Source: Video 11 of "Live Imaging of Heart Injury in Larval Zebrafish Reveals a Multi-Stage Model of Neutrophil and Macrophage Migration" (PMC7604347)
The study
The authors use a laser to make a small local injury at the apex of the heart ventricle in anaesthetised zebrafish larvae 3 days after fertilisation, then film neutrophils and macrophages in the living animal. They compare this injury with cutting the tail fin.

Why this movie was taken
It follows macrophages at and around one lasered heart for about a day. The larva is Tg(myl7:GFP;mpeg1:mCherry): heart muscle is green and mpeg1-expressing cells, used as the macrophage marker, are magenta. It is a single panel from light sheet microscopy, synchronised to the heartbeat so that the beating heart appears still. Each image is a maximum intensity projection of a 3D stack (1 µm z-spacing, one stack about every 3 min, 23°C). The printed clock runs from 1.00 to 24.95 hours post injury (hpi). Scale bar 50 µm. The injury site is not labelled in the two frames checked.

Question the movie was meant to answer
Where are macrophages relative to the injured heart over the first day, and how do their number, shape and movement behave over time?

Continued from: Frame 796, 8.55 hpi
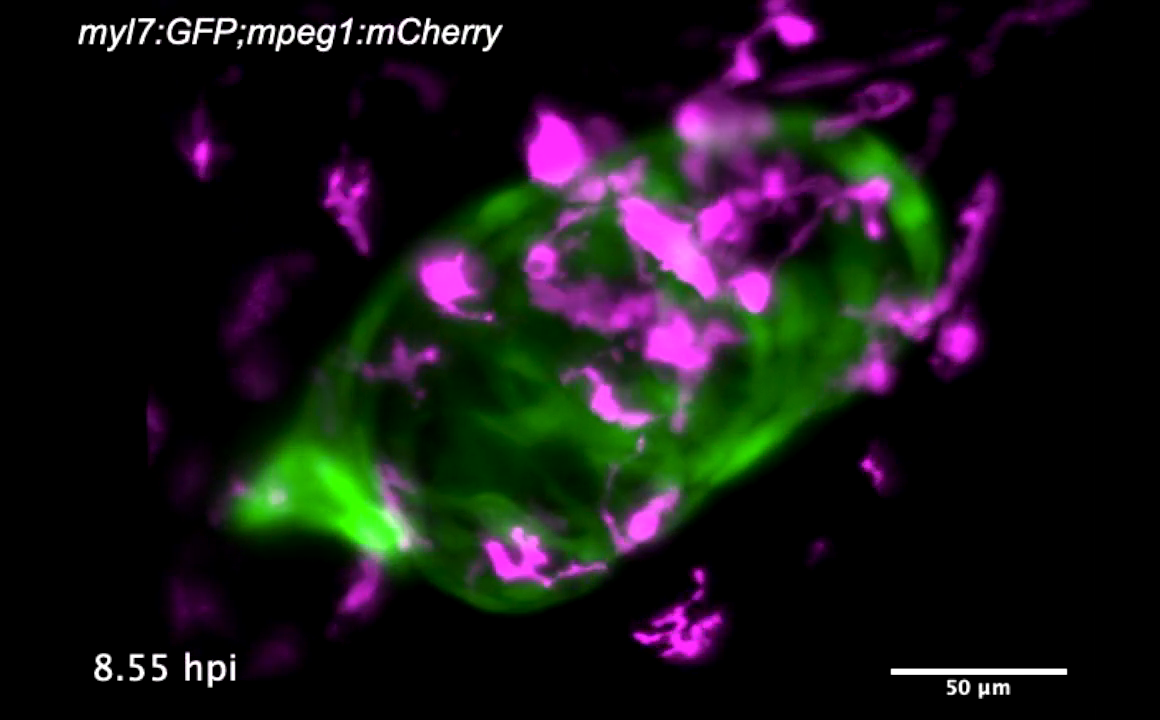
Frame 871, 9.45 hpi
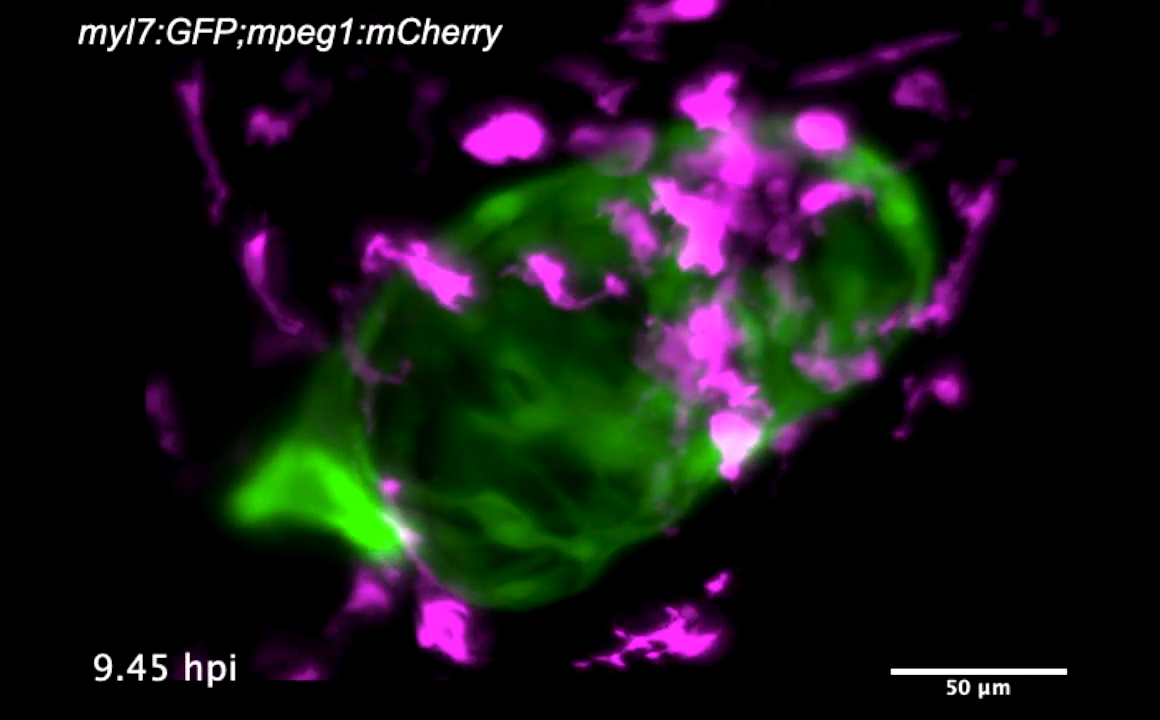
Macrophages over the heart are reorganising into a band running from the injured side's upper wall to the opposite margin, while much of the muscle toward the strongly GFP-labelled end clears. This brings them back toward the wound: signal within 25 µm of the marked site roughly doubles. The long inward-crawling cell broadens by 8.85 hpi and then largely holds its position while changing shape, so its dash has ended in local probing.

The opposite margin shows how the band forms. A branched macrophage flattens along the wall by 8.70 and bridges to a cell outside at 8.75-8.80, but then lets go. From 8.85 it crawls along the margin to meet the band by 9.10, about 45 µm in 15 minutes. Its neighbour leads the way, looking pale over bright muscle at 8.80-8.85 and purely mCherry-positive once it turns into the band by 8.95. The clearing is therefore mainly redistribution here.

The small ring I called a possible remnant sprouts branches by 8.70 and becomes an elongated cell with a long process by 9.45, so it was probably a live macrophage.

Outside the upper wall, a compact cell moves away and later nears the wall again, as pale shells appear there. These could be vacuoles left by engulfment, but their cargo is unresolved.

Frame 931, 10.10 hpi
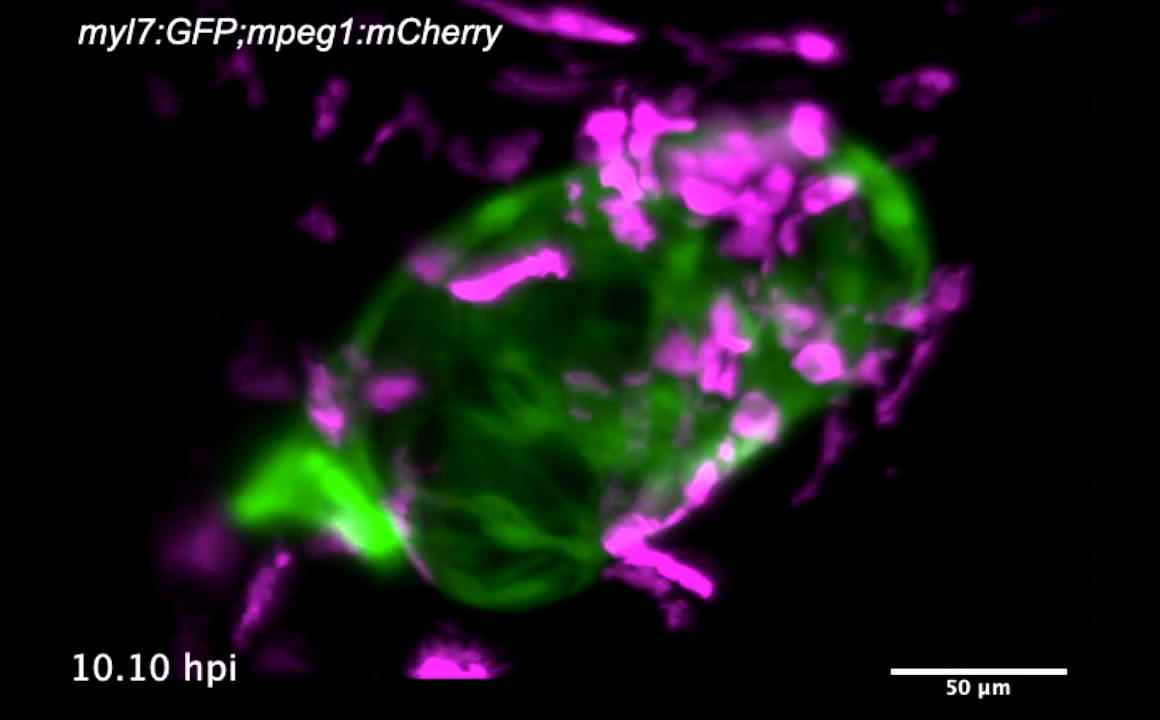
Macrophages are splitting the short-lived band into two groups, one at the injured side's upper wall, now pressed against the marked wound, and one at the opposite margin. The large cell at the band's middle sends a process toward the lower group until 9.65 hpi, but by 9.80 it has left, probably into the upper mass. A compact macrophage outside the wall probably joins it too: it stretches along the wall at 9.55, rounds up over the heart by 9.65 and has covered about 40 µm between 9.45 and 9.80, about 2 µm per minute. This fits amoeboid crawling, perhaps still guided by wound signals.

At the opposite margin, a pale macrophage, still until 9.90, becomes ring-shaped while a beaded strand appears along the wall. A branched cell outside approaches and reaches the strand's far end by 10.10, as contact or overlap. The ring suggests a vacuole, with its pale content again possibly overlapping muscle.

Near the injured side, a branched macrophage smooths into a rod between 10.00 and 10.10, probably switching from probing to crawling.

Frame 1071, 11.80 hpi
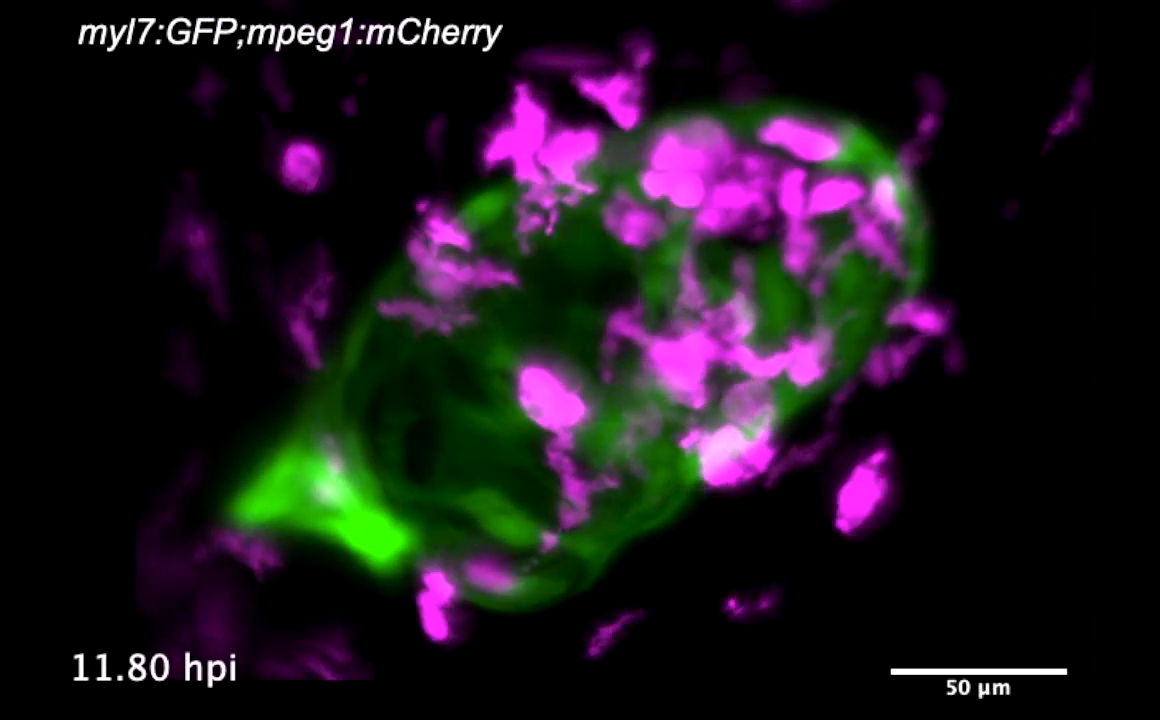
Macrophages gather at the marked wound more densely than at any earlier time: signal within 25 µm of it climbs to about 900 µm² by 11.8 hpi, roughly 1.7 times the level at 1.00 hpi. At the upper wall beside it, cells join into a column across the muscle by 11.25, then separate into rounded cells over the heart and a frayed group outside.

The opposite margin receives a clear recruit. The branched macrophage outside extends beaded processes along the wall at 10.55-10.65 hpi, then moves its body in by 10.80, about 30 µm in 9 minutes. It turns very pale as it reaches bright muscle, which fits overlap better than newly engulfed GFP.

Elsewhere, cells patrol. The rod-like cell carries a hollow about 8 µm wide at one end, probably a vacuole. It turns through roughly a right angle, extending a thin process by 10.95; a rounded body lies at the process's end by 11.05, an elongated body fills the path by 11.25, and by 11.80 it is probably the compact cell at mid-ventricle. Smooth, blurred macrophages cross faster: one near the strongly GFP-labelled end moves at roughly 5-7 µm per minute around 11.25-11.40.

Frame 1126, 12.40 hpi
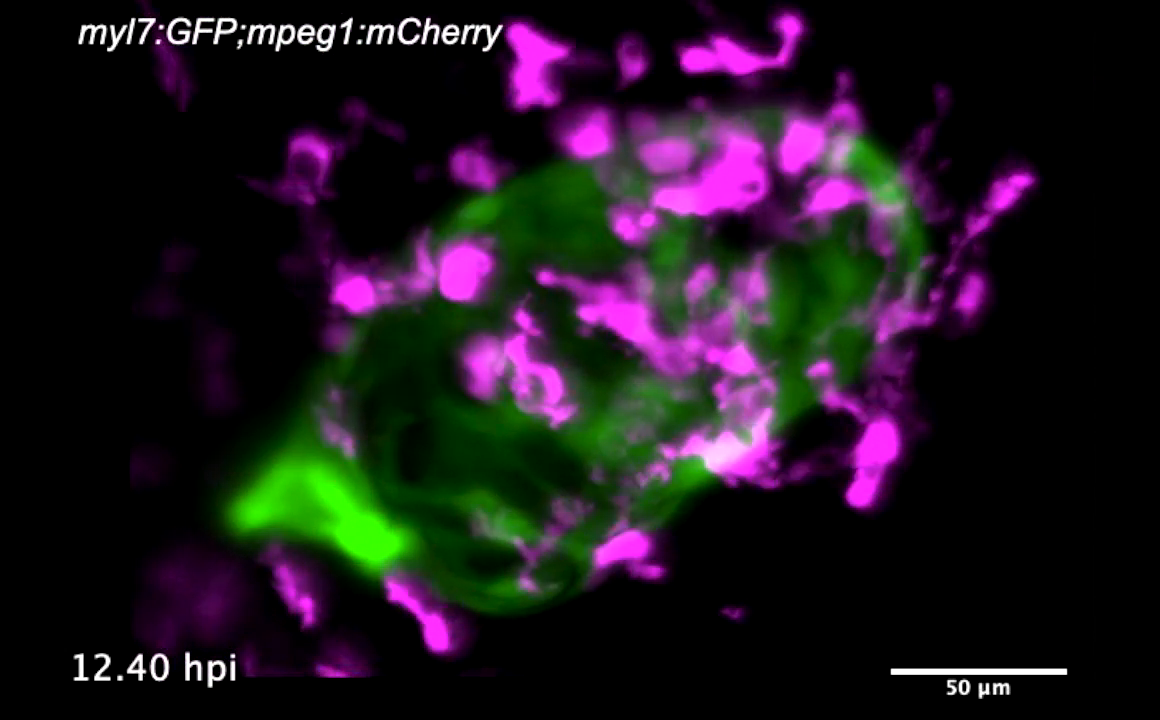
Macrophages over the ventricle alternate between rounding up and probing, while the group outside the upper wall pulls back and the muscle beneath its frayed tips clears. The crowd at the marked wound also loosens, its signal falling by more than a third. The compact mid-ventricle cell barely moves, yet its hollow appears at 11.90 hpi, closes by 12.00 and reopens by 12.20 as arms sprout. Such quick reversal suits a cup-like fold of membrane at least as well as a vacuole. Its trailing strand separates and persists as a fan-shaped body, so it was probably another macrophage.

Nearby, a branched cell inside the upper wall rounds up by 11.90 and largely stays put. A central macrophage, by contrast, stretches from 12.30 into a cell with a long leading process, probably beginning to crawl.

A pale macrophage probably slides about 40 µm along the opposite margin, fastest between 12.05 and 12.20, and loses its paleness on leaving bright muscle, again favouring overlap. The brightest pale mass there stays put, so its cargo remains unresolved.

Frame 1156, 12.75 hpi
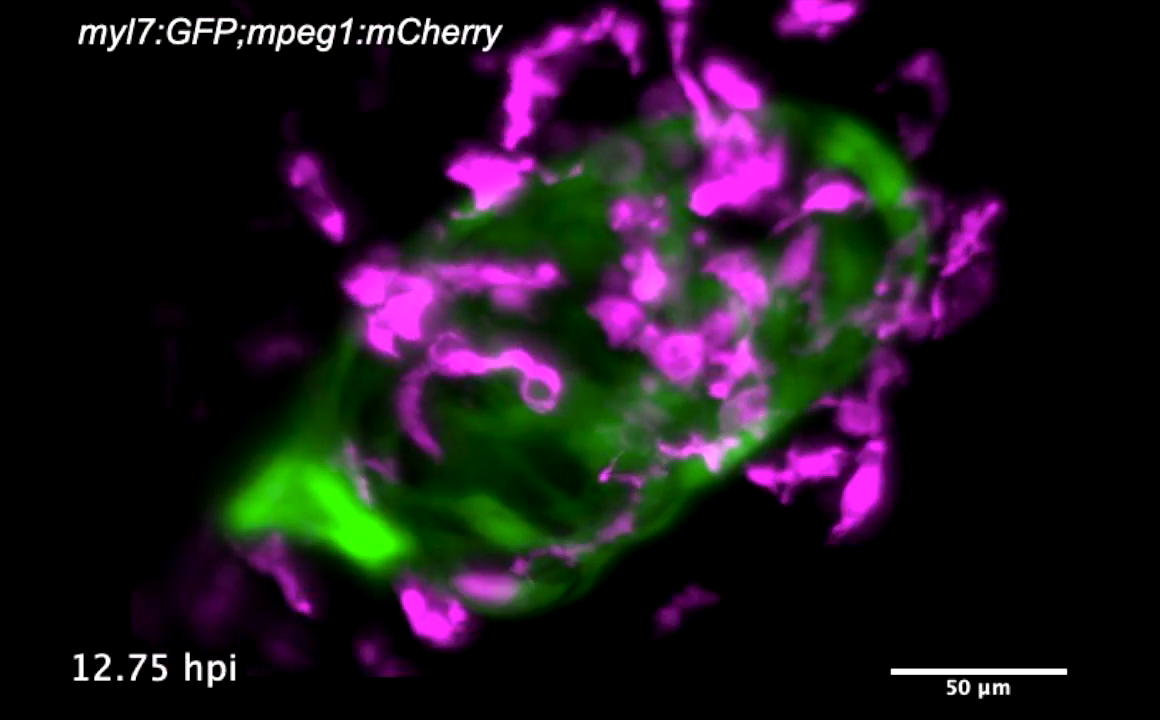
Macrophages on the ventricle mostly change reach rather than territory, but at the opposite margin a macrophage crawls out of the heart. From 12.55 hpi the brightest pale mass sends a process across to a cell outside; the process thickens by 12.65, and by 12.75 a separate body lies outside while only a beaded strand remains at the wall. Once clear of bright muscle the departing body shows mCherry alone, so its paleness came from overlap, not from a visible load of GFP-labelled muscle.

The compact cell inside the upper wall spreads from 12.45, and a long arm grows inward from its place by 12.70. A blurred, rounded macrophage just inside that wall at 12.55 shifts roughly 20 µm to reach the arm by 12.70, at 2-3 µm per minute. The central macrophage withdraws its leading process after 12.60 and becomes compact, so what I called the start of crawling was probing.

The hollowed mid-ventricle cell trades ragged branches for a smooth tail. The tail appears within three minutes and briefly meets or overlaps the wall group, so a neighbour's process may contribute. Its hollow now persists as a sharp ring, which favours a vacuole more than I allowed before.

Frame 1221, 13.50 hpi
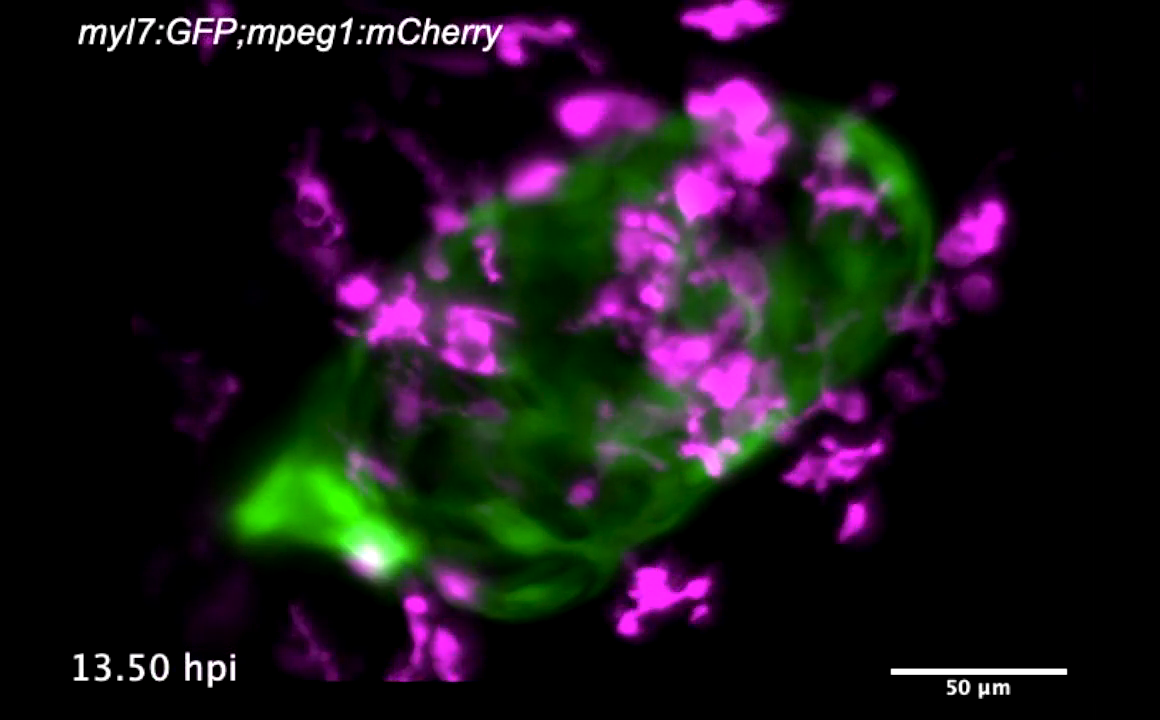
Macrophages over the ventricle are drawing back toward the walls, leaving the mid-ventricular muscle clearer, while the larger gathering spanning the heart persists. The hollow-tipped cell loses its long tail by 12.80 hpi as a compact body appears beside the nearest wall group. It probably pulled itself in, so the tail looks more like its own retractable process than a neighbour's. A hollow reappears in that body by 13.30. The long arm near it separates and is largely gone by 13.50.

Traffic remains two-way. A branched macrophage straddles the upper wall from about 12.90 hpi, and smooth bodies lie along the wall by 13.50. Two blurred compact bodies appear over the muscle at 13.30 and are gone by 13.50, perhaps having crossed quickly or at another depth.

At the opposite margin, the beaded strand breaks up by 13.30. A macrophage reaching the intensely GFP-labelled muscle at 13.45-13.50 turns very pale, again fitting overlap rather than cargo. Outside that margin, an elongated cell becomes branched as it moves at about 2 µm per minute, switching between crawling and probing.

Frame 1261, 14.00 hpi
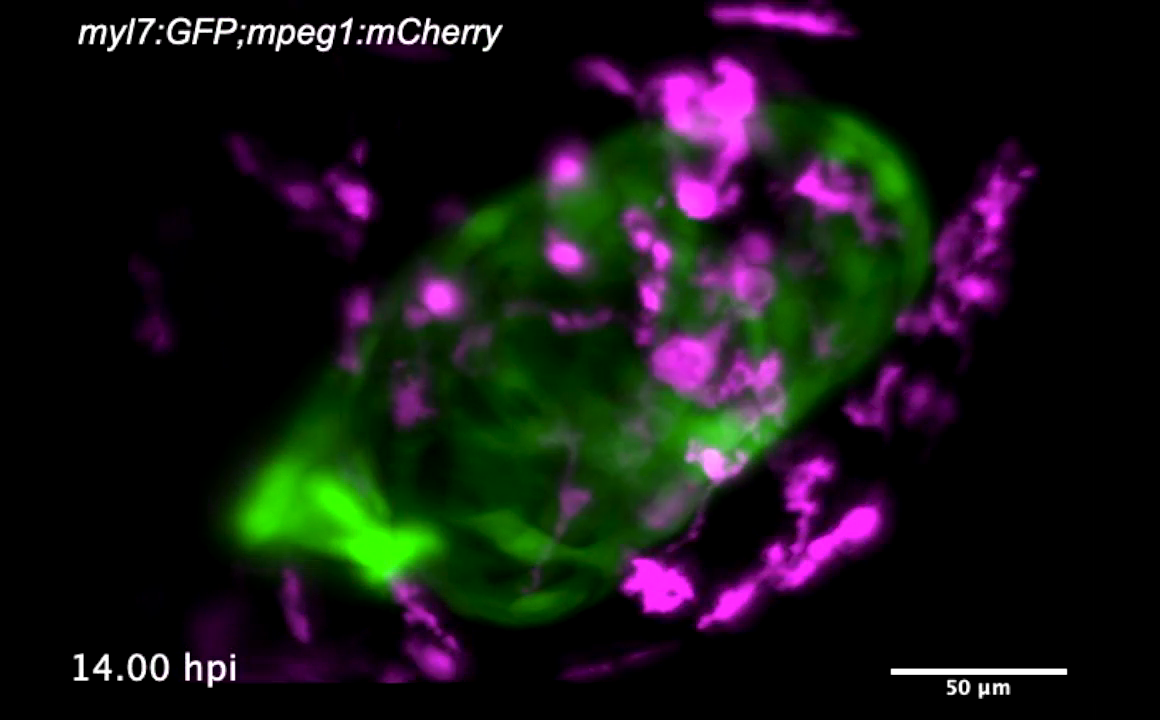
Macrophages seem to clear from the injured side's upper wall at 14.00 hpi, but the change is too abrupt to be crawling alone. Within the single three-minute step from 13.95, macrophage signal inside and outside the heart drops by about a quarter while the muscle's GFP brightens. A change in imaging or heart position therefore probably explains much of the loss, and departure cannot be measured across it.

Before that step the wall group was busy and largely intact. A branched cell spans the wall from 13.60 to 13.75 hpi, then gives way by 13.85 to a hollow, elongated cell outside and a small oval one over the muscle, possibly after crossing. Two bulky macrophages inside the wall, including the hollowed one, hold position; the outer one opens into a loop at 13.90, and both are still there at 13.95.

The main gathering across the heart persists through the step. Near the opposite margin, a compact macrophage stays put while extending fine processes, probably surveying muscle without travelling. Outside, cells stretch along the margin, probably crawling on tissue.

The very pale macrophage at the bright muscle is gone by 13.60, leaving strong GFP, so overlap still explains it best.

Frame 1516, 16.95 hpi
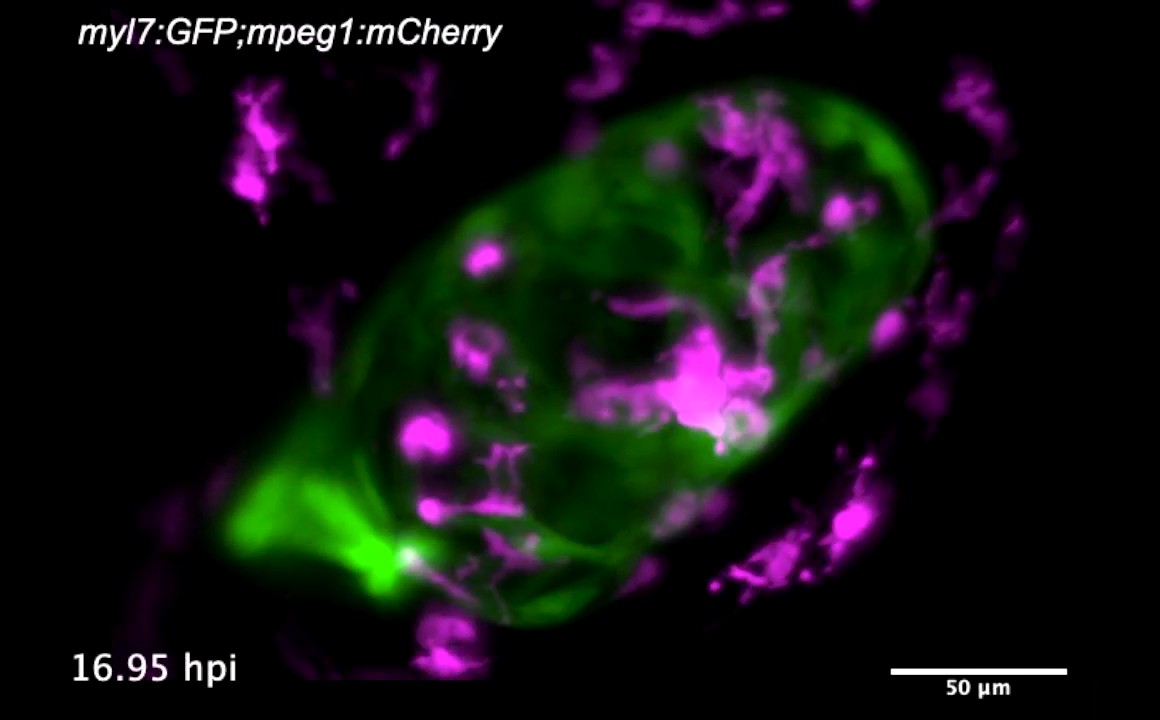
Macrophages revisit the wound, then regather at the opposite side. A bulky mass still straddles the upper wall near the heart's rounded end at 14.05-14.50 hpi. From about 14.65 elongated cells stretch between it and the wound, and signal within 25 µm of the marked site rises about threefold by 15 hpi before falling again by 16.10. The mass breaks up, and by 16.95 only a branched network lies beneath that wall.

At the opposite margin, a column spans the muscle edge at 14.95 and 15.50, branches by 16.00, then gives way to a dense mass inside from about 16.45, probably several overlapping cells. The muscle toward the strongly GFP-labelled end is sparse at 14.95, then regains branched, ringed and compact macrophages by 16.95.

A small, bright mpeg1-positive body about 6 µm wide sits over the mid-heart from about 14.25 hpi. It hardly moves from 14.6 hpi while cells around it travel, and it is gone by 15.45. It could be a tightly rounded macrophage or a fragment of a dying one; its removal was not seen.

Pale signal along the rounded wall fades as cells leave and GFP-labelled muscle remains, favouring overlap. A pale ring about 12 µm wide beside the mass suggests a vacuole, contents unresolved.

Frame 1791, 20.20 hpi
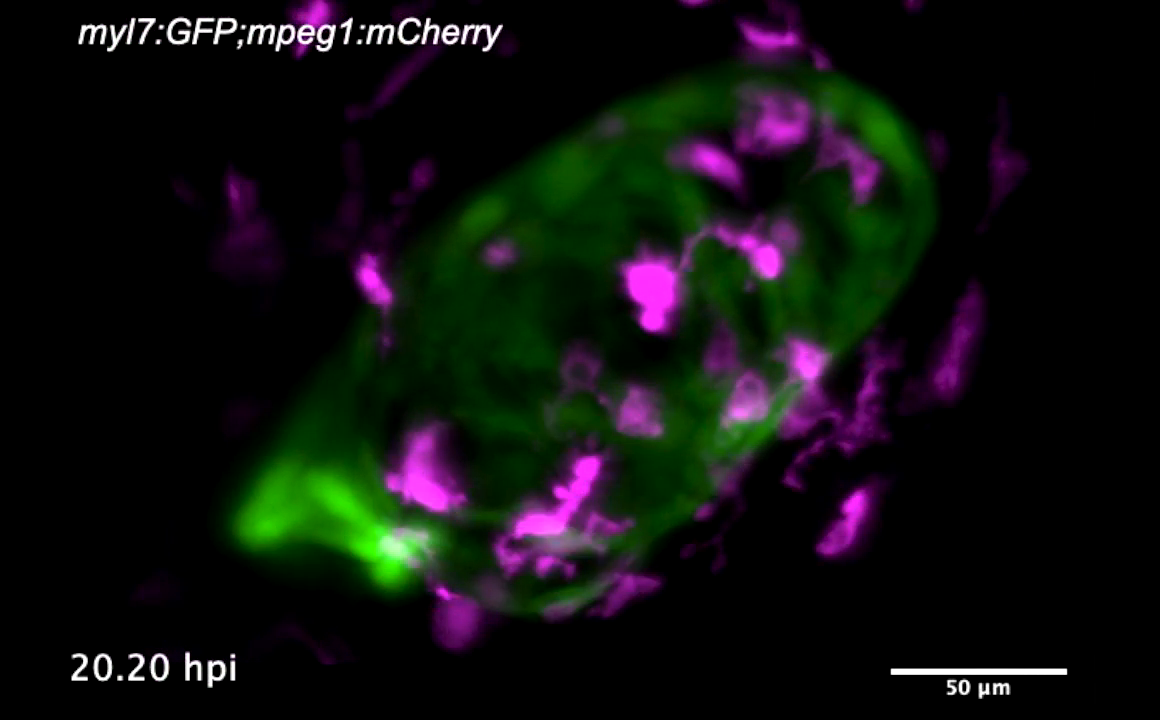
Macrophages are giving up their dense gathering at the margin opposite the wound and spreading across the heart. The large mass inside that margin holds until 18.55 hpi, becomes a ragged, branched shape and shifts inward by 19.10. Between 19.80 and 20.20 it elongates and crawls about 45 µm to the muscle band near the strongly GFP-labelled end, where it lies as a lobed, branched shape, leaving compact and ringed cells behind. The smooth body about 12 µm wide that had sat beside that band disappears from its place after 19.80, so it is not simply the same cell.

A small bright body, 7-9 µm wide, appears over mid-ventricle at 18.75, just after a very bright smooth oval over 30 µm long lay nearby for a single time point. The small body draws a neighbour: the group under the upper wall extends a process to it at 19.20, a large bright macrophage lies beside it at 19.30 and covers it by 19.35, then stays. This could be contact with a dying cell or fragment, possibly engulfment, though overlap in depth would look the same.

Beneath the upper wall, the branched network resolves into at least three smoother bodies. A GFP-bright patch remains at 19.10 where the mass had been, again favouring overlap with muscle over engulfed cargo.

